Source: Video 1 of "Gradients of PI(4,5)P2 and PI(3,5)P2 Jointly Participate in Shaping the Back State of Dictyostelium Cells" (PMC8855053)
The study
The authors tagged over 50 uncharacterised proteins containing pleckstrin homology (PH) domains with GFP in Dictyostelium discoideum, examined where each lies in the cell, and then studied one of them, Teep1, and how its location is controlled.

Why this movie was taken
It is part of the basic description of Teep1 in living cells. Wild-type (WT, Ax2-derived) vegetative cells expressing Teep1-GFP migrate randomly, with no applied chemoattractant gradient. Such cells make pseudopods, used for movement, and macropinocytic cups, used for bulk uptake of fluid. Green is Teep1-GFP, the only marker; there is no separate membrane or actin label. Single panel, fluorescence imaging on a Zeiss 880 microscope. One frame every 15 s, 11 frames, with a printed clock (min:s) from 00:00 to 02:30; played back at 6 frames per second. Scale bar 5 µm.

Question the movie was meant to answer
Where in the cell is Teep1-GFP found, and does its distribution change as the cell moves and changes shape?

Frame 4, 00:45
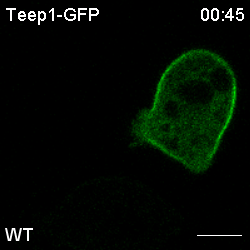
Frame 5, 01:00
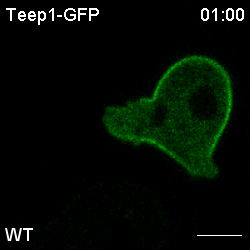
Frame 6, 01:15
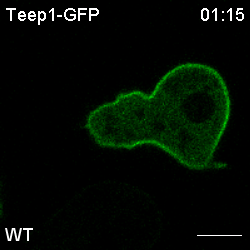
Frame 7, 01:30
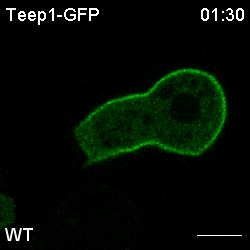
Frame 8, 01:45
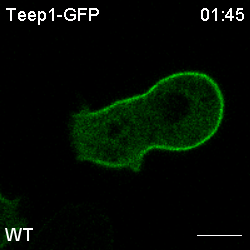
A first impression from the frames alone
Teep1 relining of a pseudopod tip precedes the stall of that part, and the gap in the line becomes the next front. Seen: at 01:00 the pseudopod has no distinct Teep1 line. At 01:15 its upper margin and most of its tip are lined, although the tip has just advanced about 2 µm. By 01:30 the lined upper tip has hardly moved, while the faint lower tip has advanced about 1.5-2 µm and become the single front. Inference: Teep1 binding may report, or help cause, the local switch-off of a front before the edge visibly stops, so the remaining gap would predict the next direction. The 15 s sampling leaves open whether the edge stopped first. This is one event, although the side-by-side relined corner and unlined advancing protrusion at 02:30 fit it.

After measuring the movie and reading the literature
Rear protein coats the pseudopod side that stalls
In one crawling amoeba, one side of a protrusion regained a rear-marking protein and then stayed still while the less-coated side moved on; three cells show a weak trend the same way, but none shows reliably that the coating comes before the stop.

Seconds-scale timing of Teep1 against edge arrest is the test this finding needs. It cannot be run here: the movies have one channel and 6-15 s sampling. What follows is correlation in three cells.

Teep1 lines the sides and rear of a Dictyostelium cell and is absent from active protrusions. The first reader proposed that on a pseudopod it returns before that part stops, and that the remaining gap becomes the next front.

The event is visible, once. At 01:15 the upper tip has a rim 1.41 times cytosol, against 1.11 for the lower tip, after both had advanced about 1.5-2 µm. In the next 15 s the upper tip moved less than 0.2 µm and the lower tip 1.2-1.75 µm. The lower margin was already weakly lined at 01:00, and the lower 'gap' at 01:15 is thinly lined rather than bare. In the next interval the relation reverses (rho +0.73). The lined corner at 02:30 appeared as that corner withdrew.

Around the outline of one cell in each of three Teep1 movies, the signal is low where edge has just advanced (3 of 3), more clearly than where it will advance. That is the known exclusion. The whole outline shows no independent relation with future movement, but it is mostly quiet rear. My first draft leaned on that result; the tip-only test corrects it. Among recently advanced edge, lined segments stopped more often in 3 of 3 cells (16/41 vs 8/41, 18/51 vs 10/51, 10/29 vs 6/28), yet correlations given past movement (-0.11, -0.38, -0.26) all have frame-bootstrap intervals that include zero, and the predicted sign appears in 10 of 16 frames, only 3 of 7 in the source movie. Prediction is thus neither shown nor excluded.

Even a true trend would not give order. Published pseudopod growth lasts 12 +/- 6 s, so the upper side could have stopped and then been lined before 01:15.

The paper reports exclusion from pseudopods and opposition to F-actin, PIP3 and Mtm6, with static profiles in three cells, but I found no edge timing. The nearest opened paper, PMC7877599, places arrest before loss of Ras-GTP and return of myosin in ten pseudopods. If Teep1 behaves likewise, its return follows the stop. Alternating tip splitting could account for one half surviving (abstract only).

Conclusion: one real event, a Teep1 example of back-state return on a spent pseudopod half. Lead over arrest is unresolved; causation is untested. Imaging at 0.5-1 s with membrane, Ras-GTP and F-actin markers would decide.

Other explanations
1) Teep1 return precedes and reports the stop (about 17%). For: frame 6; 3 of 3 cells with lined edge stopping more; V3 rho -0.36 with circular-shift p 0.04. Against: all frame-bootstrap intervals include zero; the source movie has the predicted sign in only 3 of 7 frames; V1 shift p 0.30; lined edge still kept advancing >0.4 µm in 23/41, 20/51 and 13/29 segments.
2) Teep1 causes the stop (about 2%). For: teep1-null cells chemotax slightly faster (Fig 6E,G). Against: they move more slowly at random (Fig 6B), and no local edge test exists.
3) Optical only (about 6%): tilted, thin or moving edge dims the line. For: diffuse out-of-plane edge in frames 4, 8. Against: upper tip changed 0.99x to 1.41x with steady cytosol; Teep1 is excluded from PHcrac-marked cups (Fig S2C). No membrane marker, so not removable.
Arrest first, Teep1 second, inside one 15 s gap is part of the best explanation: published pseudopod growth time is 12 +/- 6 s.

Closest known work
PMC7877599 (opened): nearest. In ten retracting pseudopods of ten cells, F-actin falls, extension arrests about 3 s later, the pseudopod stays still 4-20 s, then Ras-GTP and Rap-GTP are lost and myosin filaments accumulate (2 s before retraction). Same: a back component returns to a spent pseudopod beside a surviving one. Differs: myosin, seconds resolution, arrest first. Left as new: only the Teep1 example; its order against arrest is unknown.
PMC6203803 (opened): PIP3 and PTEN exclude each other; no stop timing in the passages read.
PMC3199247 (opened): PTEN enters from the border of PTEN-rich membrane; substrate-side waves, not pseudopods.
PMC7725310 (opened): STOP depends mainly on pseudopod size; no Teep1 or PTEN timing in the passages read.
PMC3127810 (opened): a new RasGTP patch precedes apparent tip splitting; a front marker.
PMC7465517 (opened): new pseudopods form at the strongest Ras-GTP patch; essay.
PMC2920832 (abstract only): alternating left/right splitting near the tip.
'Teep1 Dictyostelium' found only the source paper for this protein.

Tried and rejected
Withdrawn from my first draft: 'the coating adds no forecast'. It rested on whole-outline partial correlations, and the tip-only test is weaker and leans the other way. Also withdrawn: '59% of both halves kept advancing' as a key point; slightly different smoothing gives 23/41 and 25/41, and it hid the stop counts.
Counts that favour the reader: ratio >2 vs <1.6, stopped 13/27 vs 8/36 (V1) and 17/41 vs 9/50 (V3); kept advancing 13/27 vs 20/36 and 12/41 vs 32/50; stationary lined edge then advanced >0.6 µm in only 1/73 and 5/128, mostly rear. Frame-demeaned r: V1 -0.17 (local reference -0.32), V3 -0.33 (local -0.12).
Counter-example: V3 at 00:24, a slow, lined stretch (ratio 2.15, prev 0.20 µm) advanced 1.33 µm in 6 s.
Threshold on 'recently advanced' 0.3-1.3 µm: V1 -0.10 to +0.11, V3 -0.31 to -0.77 (last n=13). Segmentation settings: V1 -0.07 to -0.21, V3 -0.25 to -0.37, V2 -0.21 to -0.27. Naive p values set aside. V2 has 195 saturated px in its last frame and only 3 frames with enough advanced edge, so it is weak.

